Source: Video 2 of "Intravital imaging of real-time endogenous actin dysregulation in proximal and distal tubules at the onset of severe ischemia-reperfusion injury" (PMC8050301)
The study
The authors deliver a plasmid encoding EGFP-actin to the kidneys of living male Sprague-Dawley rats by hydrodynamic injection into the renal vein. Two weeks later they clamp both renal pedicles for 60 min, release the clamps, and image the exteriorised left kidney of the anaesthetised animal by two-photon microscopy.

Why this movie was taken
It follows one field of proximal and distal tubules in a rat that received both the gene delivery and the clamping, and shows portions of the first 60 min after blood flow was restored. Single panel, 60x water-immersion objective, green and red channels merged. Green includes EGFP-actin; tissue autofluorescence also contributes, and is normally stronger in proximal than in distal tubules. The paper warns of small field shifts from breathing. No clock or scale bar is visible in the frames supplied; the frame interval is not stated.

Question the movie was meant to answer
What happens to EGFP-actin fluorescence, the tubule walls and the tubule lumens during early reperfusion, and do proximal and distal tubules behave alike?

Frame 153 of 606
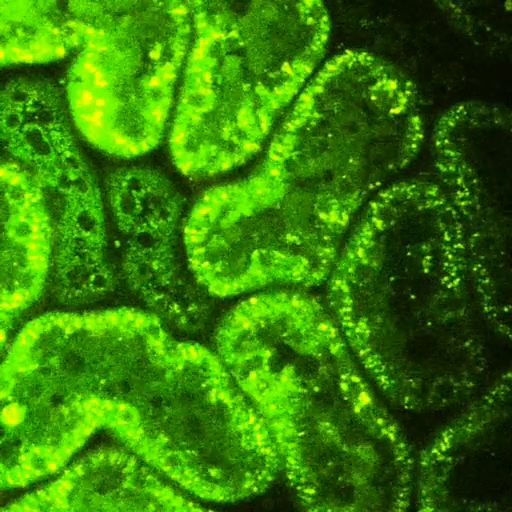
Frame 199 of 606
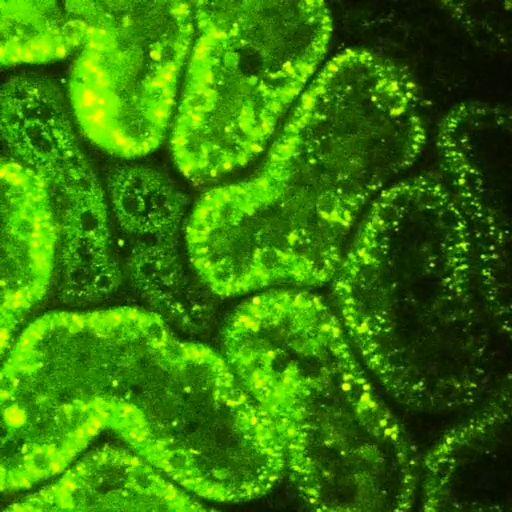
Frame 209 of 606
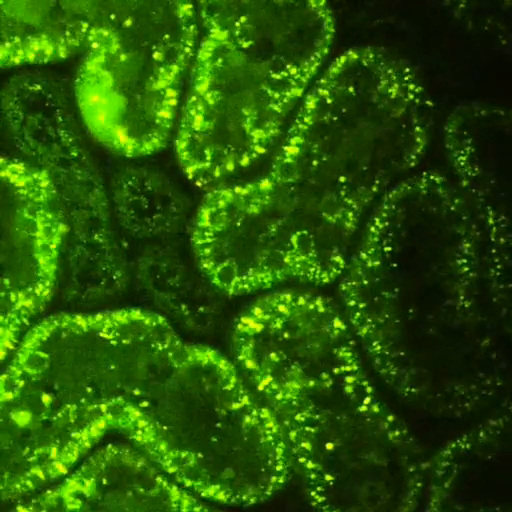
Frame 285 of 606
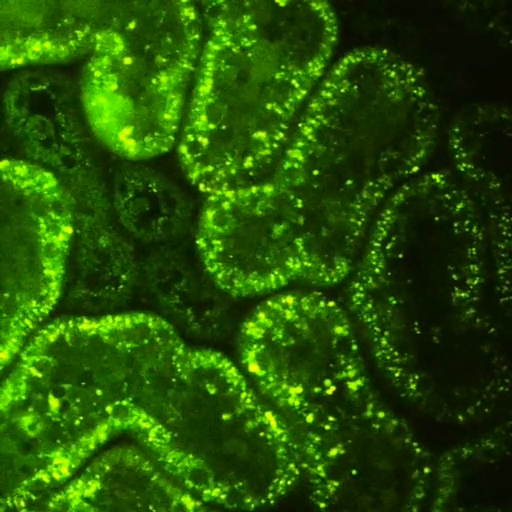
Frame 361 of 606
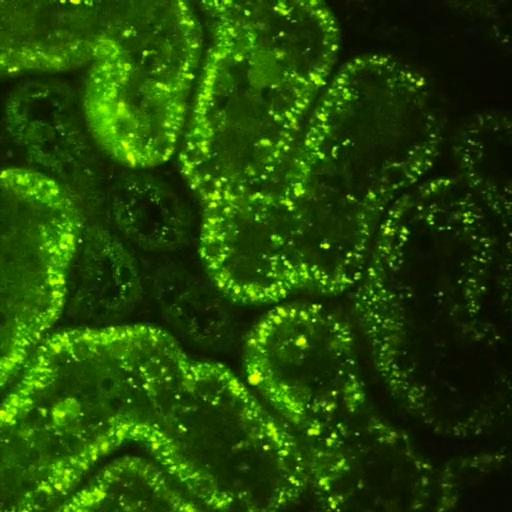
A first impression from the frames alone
Rounded cell bodies bulge into distal lumens, so distal tubules may not be entirely free of apical swelling. Frames show a smooth, round, weakly labelled lobe on one side of the central distal lumen, which bends the lumen into a crescent (clear around frames 277-363), and a similar lobe below the upper-left distal lumen. The notes say distal profiles show no blebs. Known: intercalated cells in connecting tubule and collecting duct can bulge apically, so this could be normal anatomy. Inference: normal bulging cells, mild distal swelling, or an oblique cut across a fold. It matters because the proximal-distal contrast rests on distal cells being unaffected.

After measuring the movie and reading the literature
Bulging distal cells are probably ordinary anatomy
Two of four visible distal tubule sections contain a rounded lobe beside the lumen; both lobes lie where a nucleus was seen earlier and neither is seen to grow, so they look like whole bulging cells, as described in healthy collecting ducts, although no view before the injury exists to prove it.

No pre-clamp view, sham view, z-stack or cell marker exists for these cells, so whether their shape is normal cannot be tested here. What can be tested is whether the lobes exist, contain a nucleus, and grow.

They exist. Of four distal-type profiles in view, two have a rounded lobe beside the lumen for over 100 frames. The movie is spliced, with black separators at 201, 303 and 505.

They are likely to be cells. With each profile registered, a nucleus lies at the lobe's place before the bright lobe does, in 2 of 2. Centre-to-ring intensity rises from 0.70 to 1.25 centrally and from 0.64 to 1.17 upper-left. After the splice alone, the rise holds at 17-22 of 25 shifted positions centrally and 21-25 of 25 upper-left; a rise of 0.3 or more occurs at about 3% of random positions. The size of the change depends on the chosen centre: one upper-left centre only reached 0.98. A second nucleus in the central profile appears as the first leaves.

They are not seen to grow where measurement is reliable. The central radius falls from 9.9 to 5.2 px (frames 207-331). The upper-left radius is 12.5-12.8 px at 239-287; it reads 16.8 at 331, but with a spread of 14.8-21.8 px, so later growth there is undetermined. The method detects a 15% enlargement in a clean frame.

I infer that the section is moving through domed cells. Both lumens widen and then narrow, and four proximal boxes change along with the distal one. Injury also alters proximal tubules, so that last result is supportive, not specific.

Doming has a healthy precedent. The nearest paper I opened, PMC3797415, recognised mouse collecting ducts in vivo by a 'typical, bulging luminal surface', and PMC8988037 notes that unlabelled distal tubules and collecting ducts cannot be told apart. Swelling completed during the clamp remains possible (about 18%).

The source paper describes no such lobes in the text I read, and Fig. 6 renders them invisible. Its Discussion does expect less distal damage, so the first reader's question was fair; but it also reports substantial distal damage, so two bulging cells would not overturn it.

Verdict: real lobes, most likely ordinary domed cells (about 70%), nothing demonstrably new. A z-stack before and after clamping with intercalated-cell markers would decide.

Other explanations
1. Distal cell swelling or rounding from ischaemia (about 18%). FOR: kidney clamped 60 min; lumens small; the paper reports distal damage; the upper-left edge reads 16.8 px at 331. AGAINST: the central lobe's section shrinks, and upper-left is flat over 239-287 where the fit is tight. Swelling finished during the clamp cannot be excluded.
2. Oblique cut of a wall fold (about 10%). FOR: early frames graze the wall, and the upper-left tubule bends. AGAINST: rounded one-cell outline with a nucleus and a cleft of lumen around it. It overlaps with the best explanation.
3. Anucleate bleb of proximal type (about 1%). AGAINST: a nucleus at the same registered position in 2 of 2.
4. Compression, display or motion artefact (about 1%). AGAINST: present in multi-frame averages of two profiles over more than 100 frames.

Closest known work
Nearest: PMC3797415 (passages opened). In mouse kidney in vivo, collecting ducts were recognised by a 'heterogenous cell population with typical, bulging luminal surface'. SAME: live imaging, bulging luminal cells. DIFFERS: mouse, no clamping, segment traced anatomically. What is left as new: only an unproven example in a clamped rat.
PMC8988037 (passages opened): distal tubules and collecting ducts cannot be told apart in intravital images without labels, so 'DT' here may be collecting or connecting segment.
PMC7384063 (passages opened): macula densa cells normally bulge into the lumen.
PMC3591388 (passages opened): rat collecting-duct surface; doming not mentioned in the passages read.
Searches for live imaging of distal swelling returned only the source paper as directly relevant; other hits were not opened.

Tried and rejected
A first registration failed on a function argument and was replaced. Edge radii before 207 (lobe not bounded by lumen), central radii after about 350 (fit floor) and upper-left radii after about 311 (wide scatter, some higher) were not used for a trend. Upper-left shrinkage failed its 0.85x control. Lumen area uses a relative threshold and may merge with nuclei, so only its rise and fall is used. Global decorrelation does not separate focus from injury. Video 1 as a replicate was rejected (different tubule, 24 h). Published sham images are too dim to be a negative control. An earlier draft said the paper's contrast did not rest on lesser distal damage; its Discussion does state that, so this was corrected.

